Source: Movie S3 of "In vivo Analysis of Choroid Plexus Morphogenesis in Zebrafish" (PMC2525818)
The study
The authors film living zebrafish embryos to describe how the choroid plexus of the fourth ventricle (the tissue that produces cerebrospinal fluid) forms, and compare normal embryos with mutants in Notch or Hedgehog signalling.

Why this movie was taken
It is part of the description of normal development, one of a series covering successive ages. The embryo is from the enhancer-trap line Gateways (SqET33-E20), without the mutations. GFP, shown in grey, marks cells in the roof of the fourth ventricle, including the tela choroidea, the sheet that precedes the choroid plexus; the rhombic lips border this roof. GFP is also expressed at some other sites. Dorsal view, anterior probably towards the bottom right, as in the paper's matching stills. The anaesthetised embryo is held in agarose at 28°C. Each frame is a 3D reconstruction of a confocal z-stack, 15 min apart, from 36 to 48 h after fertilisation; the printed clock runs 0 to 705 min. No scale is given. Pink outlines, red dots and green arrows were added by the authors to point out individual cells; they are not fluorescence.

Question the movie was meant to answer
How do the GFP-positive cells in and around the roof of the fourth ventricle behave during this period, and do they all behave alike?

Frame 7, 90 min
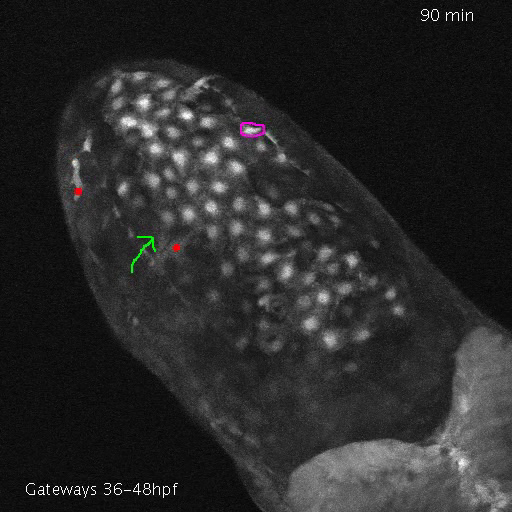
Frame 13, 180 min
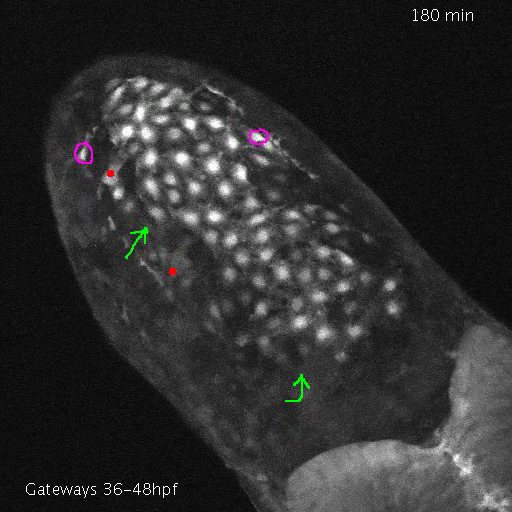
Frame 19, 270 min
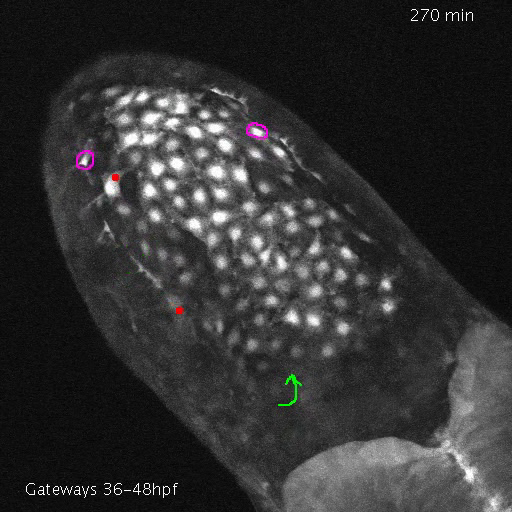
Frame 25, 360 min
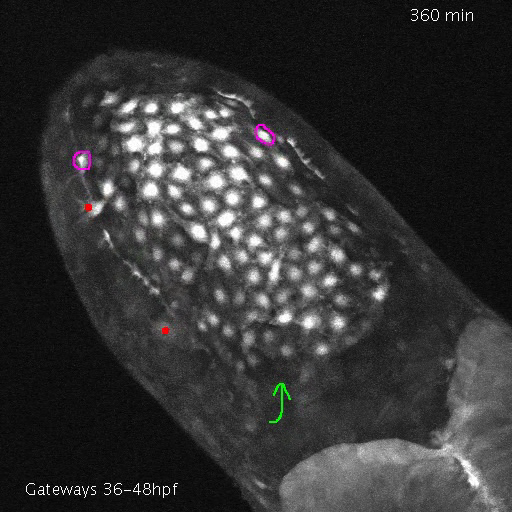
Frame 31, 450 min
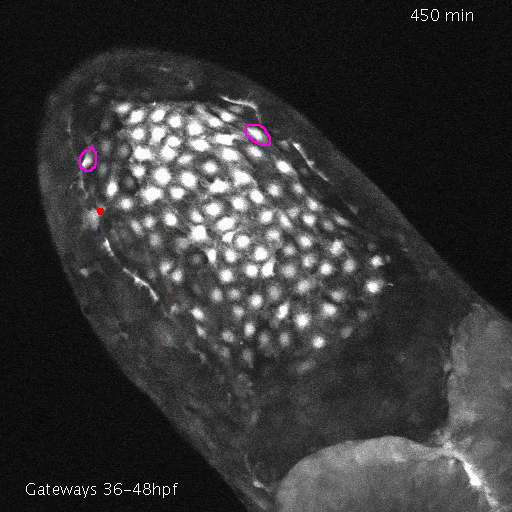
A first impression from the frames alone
The roof shortens along one axis only, hours before a compact plexus exists. Seen: anterior and posterior roof cells approach each other throughout while keeping their order, and the same cells do not draw together across the midline. The head outline and tectal lobes do not shorten with them. Inference: the first step of plexus formation may be an axial contraction, mechanically separate from a later convergence to the midline. Isotropic constriction would shrink both axes, and convergent extension would lengthen one, so neither fits simply. Lateral anchoring, anisotropic myosin or a changing ventricle shape could each produce it.

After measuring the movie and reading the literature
Brain roof shortens lengthwise more than sideways
In one filmed zebrafish embryo, between about 37 and 48 hours, the cell sheet over the hindbrain ventricle shortened by about 30% from front to back in the projected image while its width hardly changed.

Three tests that the finding needs could not be run: surface-corrected strain from z-stacks, a second wild-type movie of 36-48 h, and any measure of force. What follows is one embryo in projection.

The choroid plexus of the hindbrain starts as a thin GFP-positive sheet in the ventricle roof. I followed 42 of its cells from frame 7 to frame 48. Along the head-tail axis 38 of 42 moved toward one point, and 33 of the 34 farther from it; across the sheet only 22 of 42 moved toward the middle. The sheet shortened to 0.70 of its length, while its width went to 1.06. Order was kept, and front, middle and rear parts all shortened.

The tracking is not perfect. Only 22 of 42 tracks end close to a detected nucleus, and a second version of the tracker agreed on 30. Yet the 18 cells that pass both demands give 0.69 and 1.05, so the shortening does not rest on the doubtful tracks. Other measurements are weaker: neighbouring cells drew together only to 0.84 and unevenly, and cell density did not visibly rise, though merging of bright cells spoils that count.

The head is not a fixed frame. Its sides moved apart by 18%, so a sheet that gains 6% lags behind it. Sideways contraction may be offset by widening. Laser cuts at 24 h found higher tension across the roof than along it (PMC6395062), which fits but comes from an earlier stage.

A separate axial step before a midline step is not supported. Head-tail shortening is also the larger change in wild-type S2 (0.89) and S4 (0.75); in S4 the width shrinks as well (0.92). The mib movie shortens too, its rear patch to 0.73 while widening to 1.27, and smu is undecided. None is a negative control.

The cause is untested. Packing between cerebellum and neural tube remains possible, though posterior roof cells outrun most lateral points and anterior ones move backward. Tilt of a curved roof cannot be excluded; the nuclear-shape test is weak.

The paper says cells get closer in this phase and names the head-tail axis only later. Its fixed sheets in Figs S2 and S3 are shorter at 48 h than at 36 h, clearly in one and slightly in the other. The companion paper already says these cells migrate along this axis and coalesce (PMC2528000). What is left as new is the measured difference between axes and its presence before 48 h. Surface-corrected tracks in several embryos and junction cuts at 36-50 h would settle it.

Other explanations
1. Passive packing between the growing cerebellum and the forward-moving neural tube (about 0.25). For: the paper reports forward displacement of the sheet with the neural tube and ears; right vessel points converge in AP (+39 px at the rear, +12 px in front). Against: most lateral points move 0 to +23 px, fewer than the +40 to +50 of posterior roof cells; the left vessel does not shorten; anterior roof cells go backward while points in front stay still.
2. Tilt, bending or projection (about 0.17). For: untested without z, and adjacent cells and density change less than the whole sheet. Against: posterior, middle and anterior parts all shorten; nuclear blobs do not flatten along AP (AP/ML 1.02, 1.03, 1.18 at frames 7, 37, 48), a weak test because thick nuclei stay round and late blobs merge.
3. Isotropic contraction: unlikely in the image frame. Scaled to the widening head, ML would be about 0.90 against AP 0.70, both shrinking.
4. Convergent extension: unlikely as the main mode in S3 (area 0.74, most neighbours kept), but the late mib posterior patch (0.73/1.27, area about 0.93) looks more like a shape change.
5. Drift, tracking error or new cells: unlikely, since strict subsets agree.

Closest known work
Nearest: PMC2528000 (opened at passages), which states that Gateways cells 'migrate along the anterior posterior axis at the midline, coalesce' and start spread over rhombomeres 2-6, coalescing at 48-72 h. Same: AP movement of these cells. Left as new: the measured AP/ML difference and its presence before 48 h.
PMC2525818 (source, opened): cells getting closer at 36-48 h, no axis named for that phase.
PMC6395062 (opened at passages): roof plate growth and mediolateral tension at 24 h; no AP shortening in the passages read.
PMC4231874 (opened at passages): review of the phases; no strain.
PMC4226144 (opened at passages): another line, compact by about 72 h, with cells arriving from outer rhombomeres and the spinal cord.
Searches in checks found no such measurement in openly licensed papers.

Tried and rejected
Nearest-neighbour linking: broken tracks. Density in the hull: no rise, and merging detections make it uninformative. Nuclear shape as a tilt test: weak. Vessel points as fixed landmarks: the two sides disagree. Neighbour count in a check had an indexing error; redone in a check. A 'bright nucleus at both ends' filter kept 1 cell and is not used. Head width in S4: flat over frames 1-16 at one position and unreliable by frame 24 from background, so widening there is untested. smu: too few cells for ML. Literature on head straightening: nothing on point.

